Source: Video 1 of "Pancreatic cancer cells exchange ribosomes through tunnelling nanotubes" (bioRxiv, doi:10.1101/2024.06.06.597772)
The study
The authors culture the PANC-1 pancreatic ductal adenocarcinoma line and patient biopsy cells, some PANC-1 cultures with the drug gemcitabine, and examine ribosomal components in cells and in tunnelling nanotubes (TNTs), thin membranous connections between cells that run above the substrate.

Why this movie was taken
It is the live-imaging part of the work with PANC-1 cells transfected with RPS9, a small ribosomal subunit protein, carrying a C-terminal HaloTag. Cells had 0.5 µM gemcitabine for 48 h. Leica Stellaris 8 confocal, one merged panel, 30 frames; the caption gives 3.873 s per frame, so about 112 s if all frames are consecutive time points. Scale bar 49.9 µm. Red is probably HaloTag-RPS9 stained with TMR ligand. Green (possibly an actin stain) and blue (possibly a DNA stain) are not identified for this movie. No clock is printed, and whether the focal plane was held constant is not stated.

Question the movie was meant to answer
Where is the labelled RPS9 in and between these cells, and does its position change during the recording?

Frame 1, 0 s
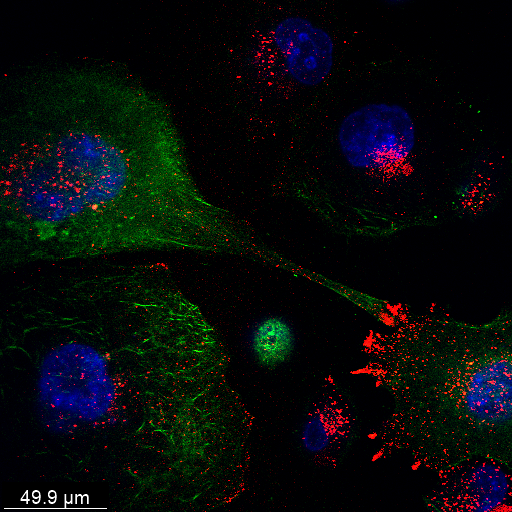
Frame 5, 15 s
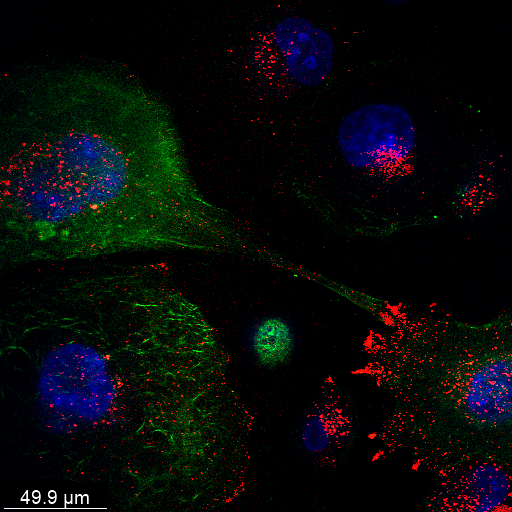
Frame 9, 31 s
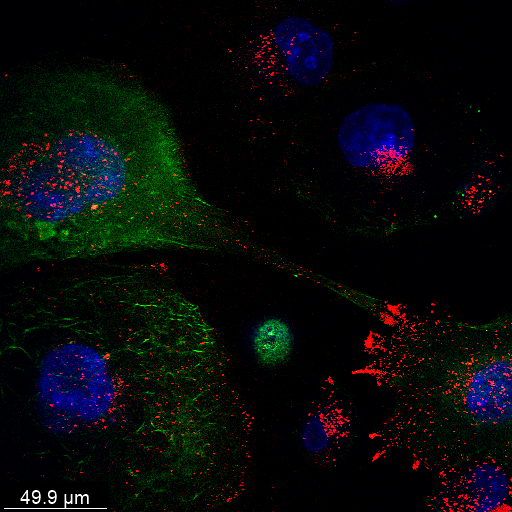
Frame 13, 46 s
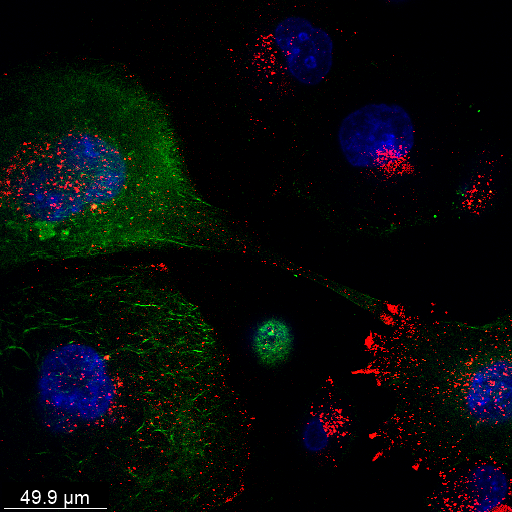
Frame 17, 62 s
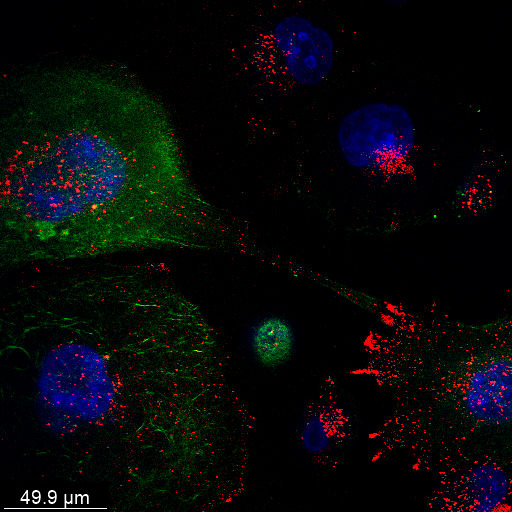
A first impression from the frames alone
One cell keeps dense, radially pointed RPS9-tagged deposits at its margin tips. Seen: large wedge- or spike-shaped deposits sit at the points of a scalloped edge, stay in place for 112 s, and also occur where no other cell touches. Known: lysosomes can be moved to the periphery near adhesions, and local translation near adhesions has been proposed. Inference: these could be peripheral lysosomes holding HaloTag, adhesion-linked ribosome clusters, or ligand and cell debris stuck to the substrate. Because tips without a partner have them, they do not depend on the intercellular connection.

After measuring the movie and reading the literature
Ribosome-protein label fills tips of a cell's edge
In one of seven pancreatic cancer cells in view, the red label for a ribosomal protein fills seven outward-pointing corners of the cell edge and stays there for two minutes, including at least two corners touching no other cell, but the movie cannot show whether this is ribosomes, label-filled vesicles or unspecific dye.

What the movie cannot decide comes first: it has no ligand-only live control and no marker for adhesions, lysosomes or rRNA, so the identity and cause of these deposits are untested.

What is seen: one large PANC-1 cell, on which the intercellular bridge lands, has a scalloped edge whose outward points are filled with saturated red, the presumed HaloTag-RPS9 label. There are seven deposits, 4-16.5 µm long and 8-29 µm2. They continue the cell's own outline, though at the strictest green threshold one is only 32% inside it and two small red spots lie just outside the upper edge. The envelope holds for 112 s: no drift, patch correlation 0.87-0.96, movement at most about 0.5 µm. Large wedges occur in 1 of 7 nucleated cells. A second, small cell has one smaller deposit at its pointed apex and a third has small margin spots, so "one cell" is too strict. Two of seven tips clearly face empty space; two more are roughly 5-10 µm from the small cell. This supports the first reader's point that a bridge is not required, for this cell only. Clipping at both ends means that "dense" is a display statement.

What is inferred: the pixel pattern inside the four largest deposits decorrelates within 20-60 s, whereas a simulated static, clipped, fading object does not. That argues against inert debris, but a uniform red disc also decorrelates, so turnover is suggested only. Red elsewhere is mostly perinuclear puncta, unlike the pattern the authors describe for the construct. Ligand-bound HaloTag persists in lysosomes, and lysosomes are enriched at focal adhesions. I favour packed label-bearing vesicles in anchored corners, about 45%. Ribosomes or RPS9 itself: 22%, helped by leading-edge translation reports and an RPS6 bulb in Fig. 2B, weakened by scattered proximity dots in Fig. 3D. Non-specific ligand: 20%; the transgene-free control was fixed, not live.

The preprint does not discuss the deposits in the text or in Figs 1-3. Supplementary images, including S3E and S9, could not be displayed. No second movie exists. The nearest opened paper, PMC13703789, shows identified lysosomes at adhesions and protrusions; what is left is a single-cell example with an unidentified label. Its use is as a caution: red where the bridge lands looks like red at tips with no bridge, so red alone is not evidence of ribosomes there.

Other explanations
Ribosomes or free HaloTag-RPS9 concentrated at the tips, 22%. For: translation factors and active ribosomes reported at leading-edge adhesions; RPS6 antibody bulb at a nanotube end in Fig. 2B. Against: HaloTag-RPS9/RPL24 proximity signal in a spread cell is scattered dots, no filled wedges; no rRNA or translation signal here.
Non-specific TMR ligand on adhesions or membrane, or bleed-through, 20%. For: radial, stable, wedge-like. Against: up to 29 µm2 and 16.5 µm, beyond ordinary plaques; green in the deposits is only 2-9 units; interior change. Decisive ligand-only live control absent.
Ligand or debris stuck to the substrate, 8%. For: two small red spots lie just outside the upper edge and one deposit is only 32% inside the strictest green mask. Against: shapes continue the cell outline; interior change.
Focus, drift, splice or display artefact making the pattern, 5%. Against: no drift, distinct frames, persistence. Saturation exaggerates density. Peripheral green and blue fall more than perinuclear; bleaching with clipping and focal drift cannot be separated.

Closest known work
Nearest: PMC13703789 (opened): LAMP1- and LAMTOR4-positive vesicles enriched at paxillin-positive focal adhesions and elongated protrusions in HeLa cells; same place and stable label, but identified lysosomes. Left as new: only that a HaloTag-RPS9 preparation shows tip deposits, in one PANC-1 cell.
PMC7923692 (opened): lysosomes brought near focal adhesions.
PMC9385206 (opened): ligand-bound HaloTag persists in lysosomes.
PMC5577505 (opened): translation factors with nascent adhesions and active ribosomes at fibroblast leading edges; identified molecules.
PMC4764586 (opened): beta-actin mRNA corralled near adhesions, with ribosome tracking; no micrometre-scale deposits in passages read.
PMC6639073 (opened): silent RNA clusters at retracting tips; RNA, not ribosomal protein.
PMC7660134 (opened): ribosomal-protein mRNAs translated in protrusions, new proteins accumulate in the nucleus.
PMC13399049 (opened, same group's review): passages read do not mention edge deposits.

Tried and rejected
Stage drift and repeated frames: rejected. "No red outside the cell": wrong as first written, two small spots lie above the upper edge. "One cell only": narrowed, a second cell has one smaller tip deposit. Static saturated object as the cause of decorrelation: simulation stays flat, but a uniform red disc falls too, so vesicle turnover is not claimed. Smallest tips (15-18 interior pixels): correlation unusable. Intensity loss as focal drift: confounded by clipping and bleaching. Every lower tip partner-free: rejected, a faint small cell is near two. Lamella dots as stable puncta: correlation 0.27-0.37 at one frame, 0.01-0.05 at 15.

